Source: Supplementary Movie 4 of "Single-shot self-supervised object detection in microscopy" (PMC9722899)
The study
The authors develop LodeSTAR, a deep-learning method that is trained on a single unlabelled image of one object and is then used to locate objects in microscope images. They test it on simulated images and on several kinds of experimental recording.

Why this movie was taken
It is one of the tests on real cells. It shows pancreatic stem cells in culture, from a public Cell Tracking Challenge time-lapse (dataset PhC-C2DL-PSC). The images are greyscale; no fluorescent marker or treatment is described. The network was trained on one crop of one cell and then applied to the whole series. Red crosses, under the label "Detections", are positions reported by the software; they are not a stain and may or may not coincide with a cell. The supplement says the software's score map is also shown, but it is not visible in the first and last frames. The printed clock runs from 0.00 to 99.33 h over 150 frames, about 40 min apart if evenly spaced. No scale bar is visible in those frames.

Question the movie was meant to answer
How do the cells' number, shape and arrangement change over the recording, and how well do the crosses match the visible cells?

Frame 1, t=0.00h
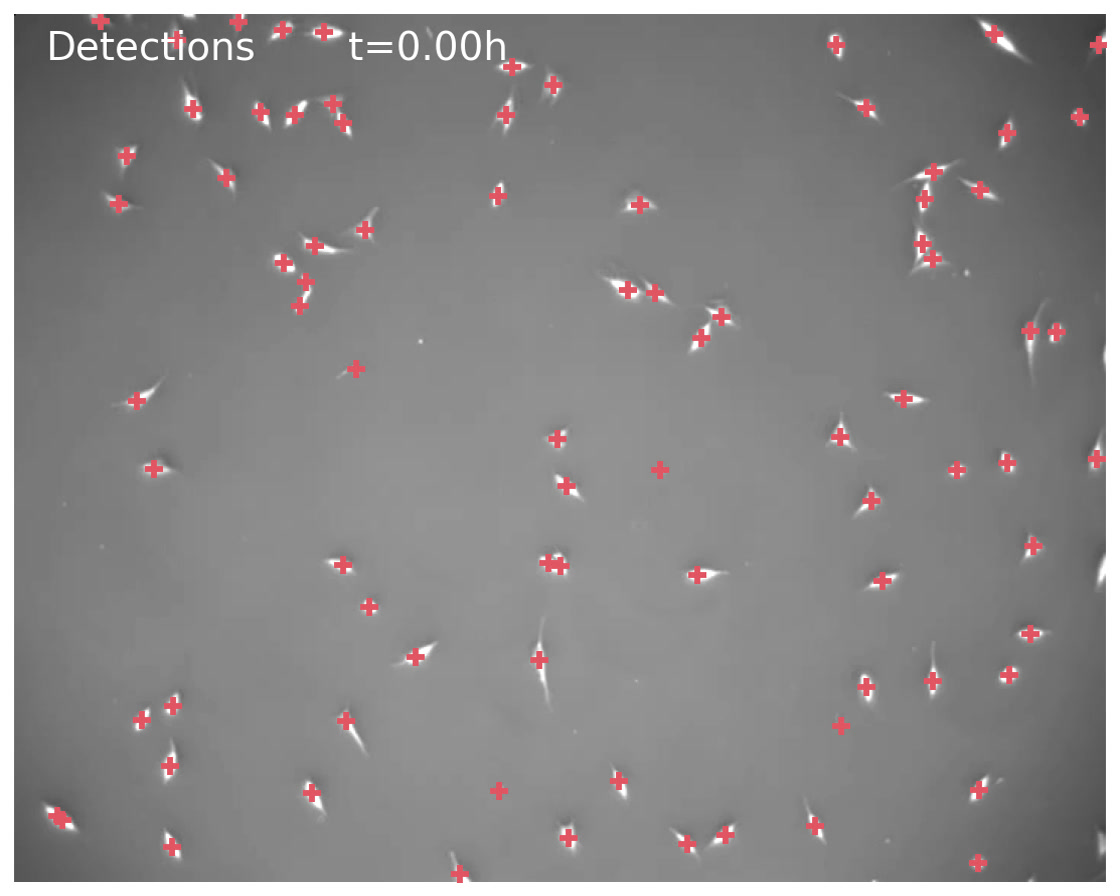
These are pancreatic stem cells growing on a culture surface, at low density and with most of the substrate still bare. Adherent cells like these typically grip the substrate through integrin-based adhesions, push out actin-driven protrusions at one end and retract the other, and round up to divide. With no label, phase contrast shows thickness and refractive index: the thick cell bodies are bright, while very thin lamellae may go unseen. Over about 99 h, the series can show whether proliferation outpaces loss, and how crowding alters shape and spacing.

At the start, most cells are already attached and polarized, with small spindle or teardrop bodies drawn into one or two tapering processes, a form consistent with migration, though one frame cannot show movement. Others are compact and rounder; they could be weakly spread, preparing to divide or dying. Most cells lie alone, but a few sit in pairs or short chains, possibly recent sisters or cells that met while wandering.

Just over 80 crosses mark mostly single cell bodies, so they approximate the starting population. They are not an exact count: a few cover little or no visible cell, one elongated cell near the lower left corner appears to carry two, and some cells cut by the right edge have none.

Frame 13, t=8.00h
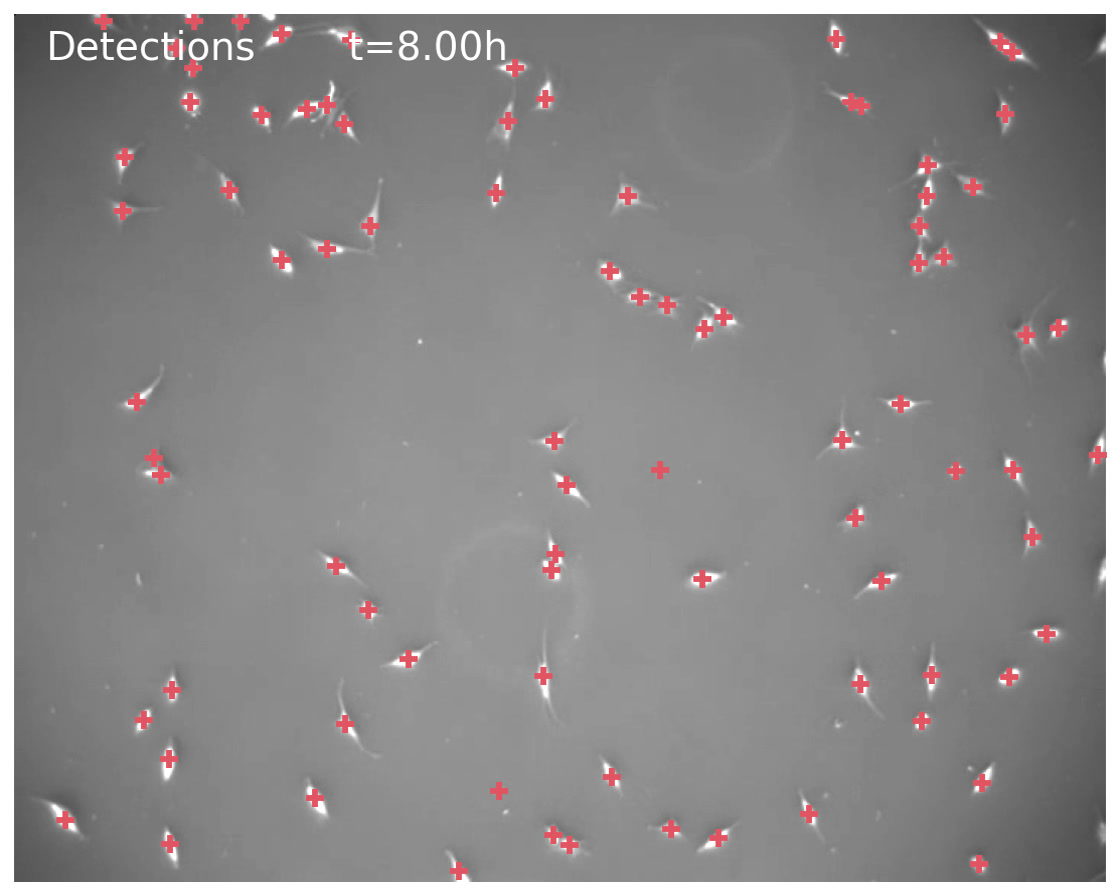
Over these 8 hours the cells mostly explore in place. Many lengthen or redirect their tapering processes, but most bodies shift by about a cell length or less, so their polarized shape has not yet meant much travel. They are probably still building adhesions, with protrusion and retraction nearly balanced.

Proliferation has begun. In the short chain near the centre of the upper half, one cell is swollen and bright at 2.67 h, and by 3.33 h two bodies lie in its place, then move apart. This fits mitotic rounding, when cells loosen their adhesions, followed by respreading. The lower end of the upper-right chain also gains a body by 6.00 h, probably another division.

Some objects are only passing through. A bright two-lobed body beside the upper-left cells at 0 h is gone from there by 0.67 h, when a similar one lies about seven cell lengths away, and by 1.33 h neither is present; an adherent cell cannot crawl that far, so this is probably one drifting, unattached cell or piece of debris. Crosses also double up on some elongated cells and persist at apparently empty spots. Their total is about 82 at both ends of the interval, so it does not resolve the few divisions.

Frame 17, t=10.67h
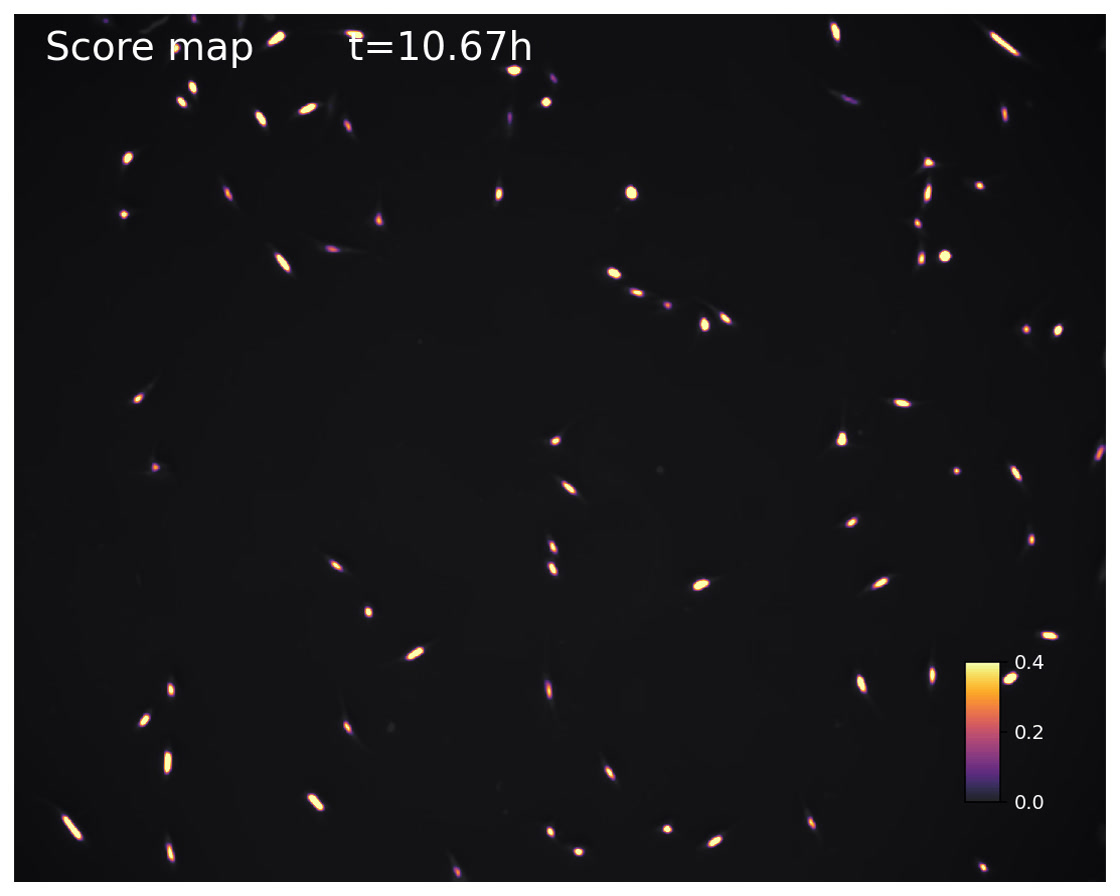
The population stays sparse and largely in place: most cells keep their position and long axis, so travel remains slow while turnover and division continue locally. By 9.33 h the cells still have their tapering processes. The view then fades into the software's score map, so the later loss of processes is not retraction, and a dim spot does not mean a dying cell.

A compact cell near the upper left corner at 8.00 h is replaced by two strong, separate peaks by 10.67 h, possibly a division. Near the lower edge, two neighbours move farther apart, perhaps sisters respreading. Two peaks become notably round, one at the three-pointed cell in the upper centre and one in the upper-right chain; mitotic rounding is possible, but the map cannot confirm it. A small object in the lower right is gone by 8.67 h, probably detached or debris.

One apparently empty site still scores as a small peak, whereas the doubly marked cell on the left gives one peak, supporting overcounting.

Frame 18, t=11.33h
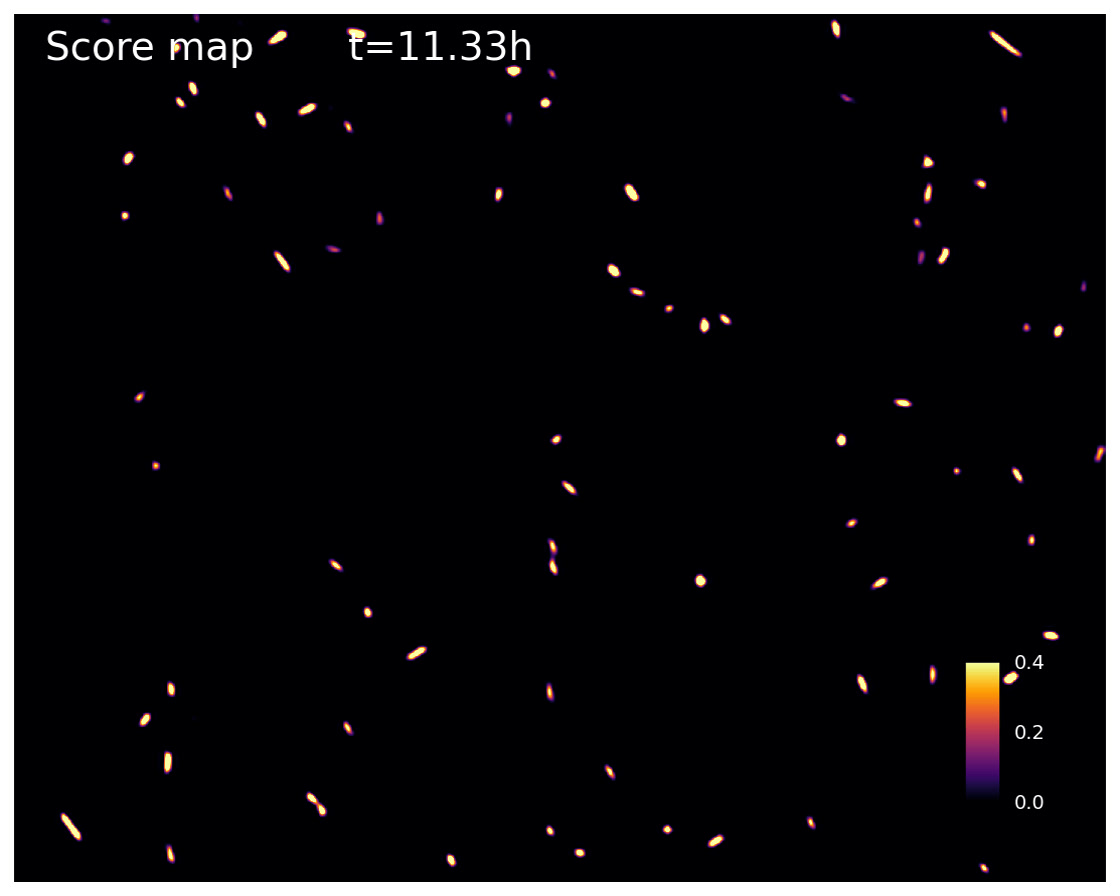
Several cells now appear to be passing through division at different stages, as expected of an unsynchronised population. The two peaks that were round at 10.67 h, in the upper centre and beside the upper-right chain, are each elongated by 11.33 h. That strengthens the case for mitotic rounding: a spindle separating the chromosomes, then an actomyosin ring pinching the cell, would stretch it like this within 40 min. Neither has split into two peaks, so respreading of a single cell remains possible.

Near the lower left, one elongated peak has become two touching lobes, perhaps sisters near the end of cytokinesis, though a long cell scored twice could look similar. Meanwhile, the cell right of centre in the lower half and another farther up and to its right have become round, possibly entering mitosis.

Most other cells hold position and axis. The faint remaining processes vanish because the score map now fully replaces the phase image, not through retraction.

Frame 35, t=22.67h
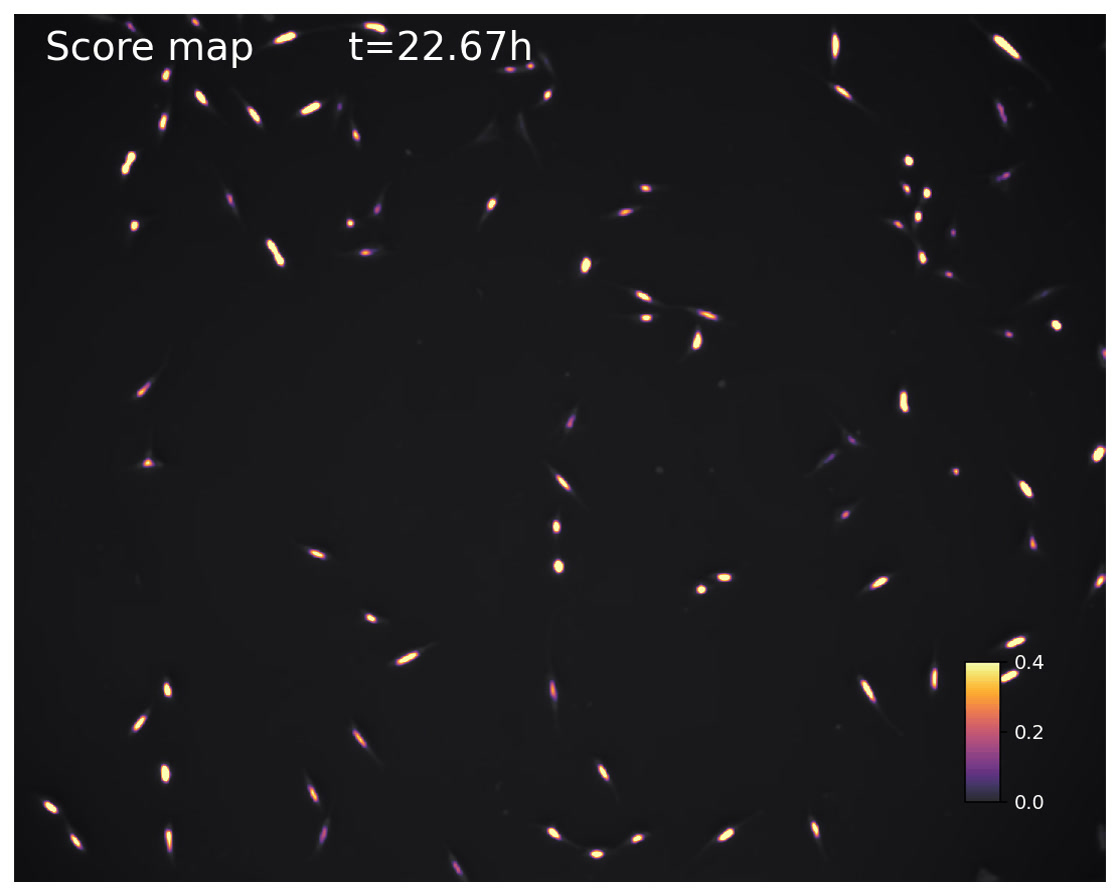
Division is now visibly adding cells. The round cell right of centre in the lower half and the compact one farther up and to its right each became two, the first by 12.00 h, the second by 15.33 h. The upper-centre cell also resolves into two peaks by 12.00 h, weakening the single-cell respreading explanation. Toward the right edge, a cell rounds by 16.00 h, becomes two-lobed at 17.33 h and separates by 18.67 h, the sequence expected of rounding and cytokinesis.

The daughters differ afterwards. One pair stays compact and close, while the pair above it is slender, tapered and low-scoring by 22.67 h, probably because those cells have readhered and flattened. Division therefore outpaces dispersal, leaving sisters as local pairs.

The long cell near the lower left corner passes through the same steps: it contracts by 16.00 h, is two-lobed at 17.33 h and is two by 18.00 h. That favours a real division over two overlapping cells, and supports its earlier double cross as an overcount of one cell. The elongated cell to its right instead shrinks to a compact body by 18.67 h and stays single. Processes reappear only because the phase image is returning.

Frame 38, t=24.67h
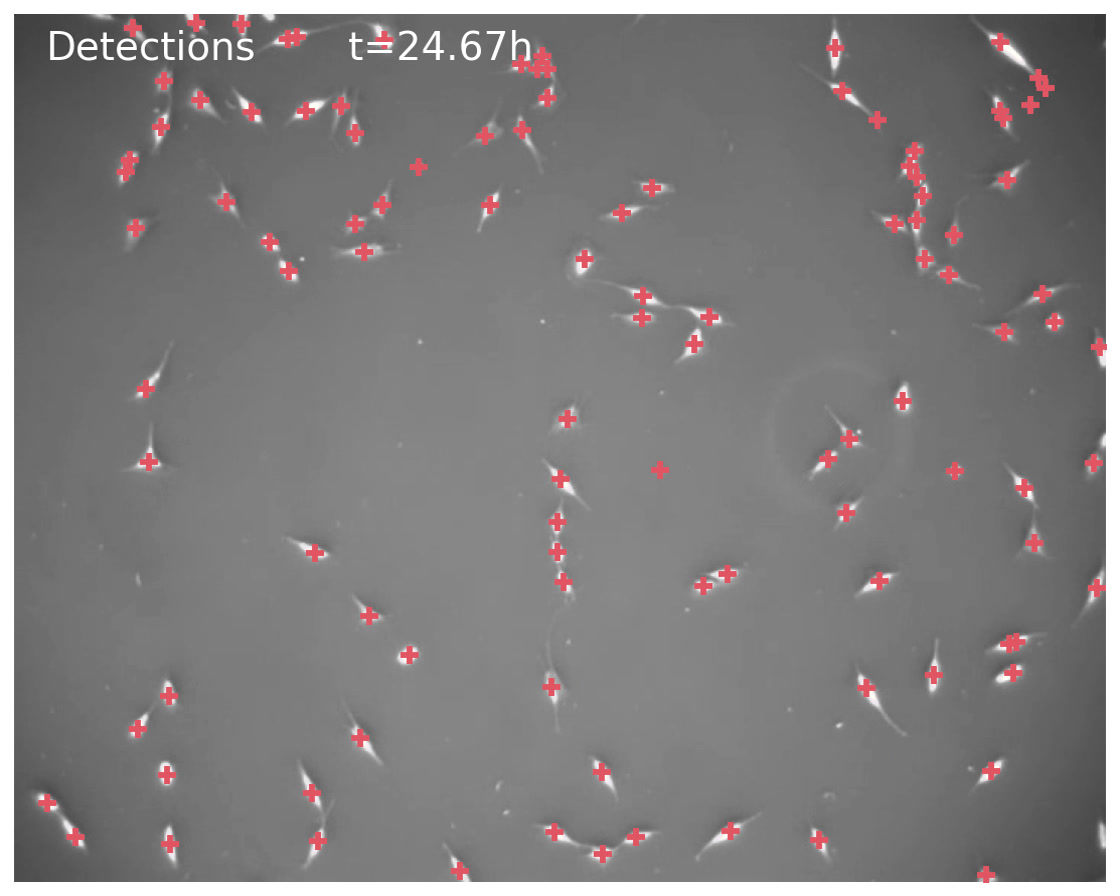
Several cells complete division within these 2 hours, and another starts, so proliferation continues without synchrony. In the central chain, the round lowest cell at 22.67 h becomes two closely spaced bodies by 24.00 h, and by 24.67 h they sit apart along the chain, probably lengthening it by cytokinesis. In the upper left, a long two-lobed cell resolves into two bodies by 23.33 h that still lie end to end at 24.67 h, and a compact one at the right edge also appears to split. Left of centre in the lower half, a cell still elongated at 23.33 h is round by 24.00 h and stays so, as expected of mitotic entry, when cells dismantle adhesions and stiffen their actin cortex; it has not divided yet.

The returning phase image shows tapered processes on the low-scoring right-hand pair, supporting the idea that these daughters respread and flattened.

Crosses now number about 107, versus just over 80 at the start, but this overstates growth: several mark bare substrate and some cells carry two.

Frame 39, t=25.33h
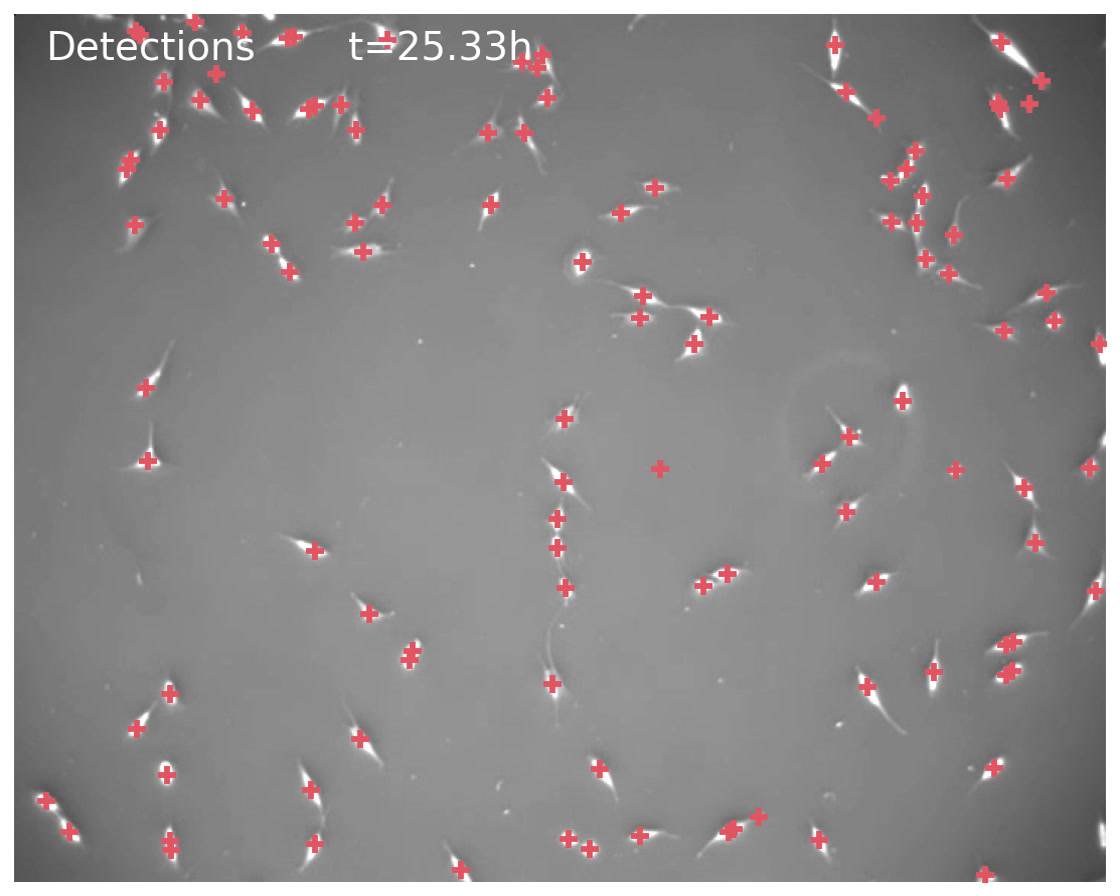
The cell left of centre in the lower half, round since 24.00 h, has now stretched into a short two-lobed body. This supports the earlier reading of mitotic entry: after about 80 min of rounding it is probably in anaphase or early cytokinesis, though the lobes have not separated. Another cell, just above centre, loses its teardrop taper and becomes round and bright, perhaps the next to enter mitosis; one frame cannot exclude temporary detachment.

In the upper-right chain, the crowded upper cells open into a short arc as one body swings out to the left, leaving a gap from the cells below. The number of bodies marked there does not rise, so this looks like rearrangement, perhaps sisters respreading, rather than a new division.

Most other cells hold position and keep their processes. New double crosses on several elongated cells, one on a process near the lower edge, and persistent crosses on bare substrate still inflate the count.

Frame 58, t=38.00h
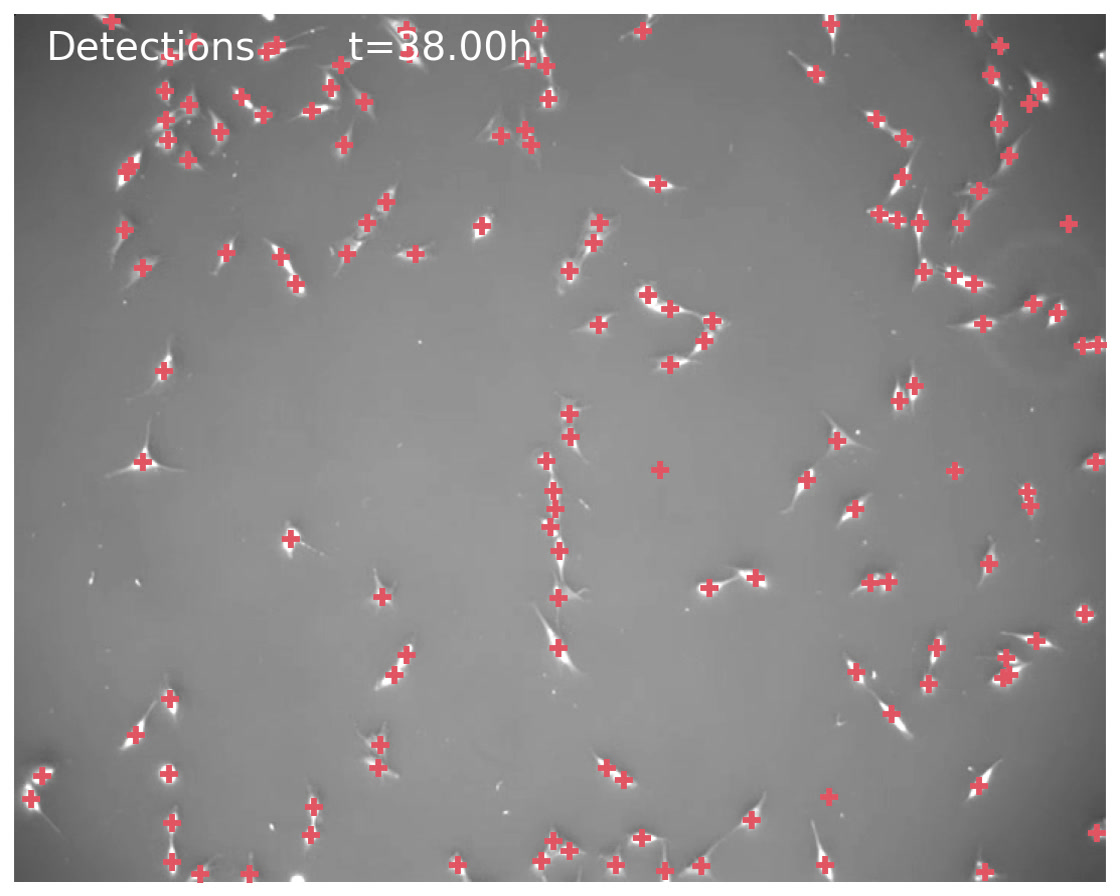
Proliferation is now the main change: a wave of local, still unsynchronised divisions fills in existing groups while large areas stay bare. The cell just above centre that had rounded becomes two by 32.00 h, and the two-lobed cell left of centre in the lower half separates into two, supporting mitosis in both. A cell near the lower edge rounds at 29.33 h and is paired by 32.00 h; another further left rounds at 34.00 h and is two by 38.00 h.

Daughters mostly stay within a few cell lengths, so chains lengthen. The central one gains bodies, probably by division, while its lowest cell moves closer. In the upper right, cells spread into two loose strands; one strand includes the apparent daughters of a cell that was round at 29.33 h.

Roundness alone is not mitosis: one lower-left cell stays compact and undivided, perhaps poorly attached or dying. Crosses reach roughly 140, but at least four mark bare substrate.

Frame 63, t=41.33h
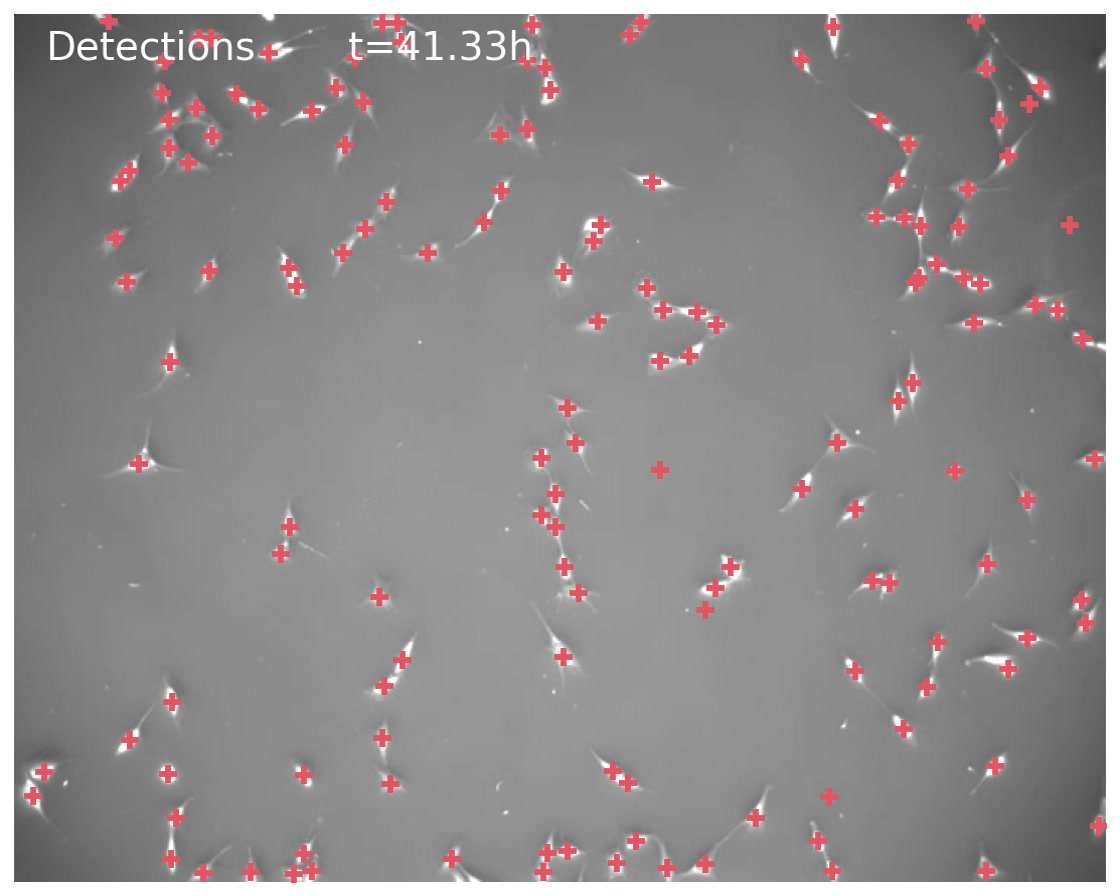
Division remains the main driver of change, and several cells go through it in sequence here. In the upper centre-left, a round bright cell stretches by 38.67 h, becomes two by 39.33 h and leaves a slender, tapering pair, so cleavage and respreading take only 2-3 h. Near the lower edge, right of centre, a cell loses its long process and rounds by 38.67 h, then is paired by 41.33 h. Compact cells left of centre and at the right edge also become two, and the upper-centre arc gains a body, probably from within.

Sisters do not always stay close: a pair near the lower left edge separates by roughly three cell lengths, so migration also spreads the cells. Conversely, the linked pair right of centre contracts into a bright, lobed cluster; mitosis, detachment or death could explain this.

In the lower right, a slender spindle slides against the thick cell below it, and by 40.67 h the two look like one polarised body under a single cross. Both were separate cells hours earlier, so contact here makes the software undercount. The doubly marked cell above drops to one cross, more likely an earlier overcount. The crosses on bare substrate persist.

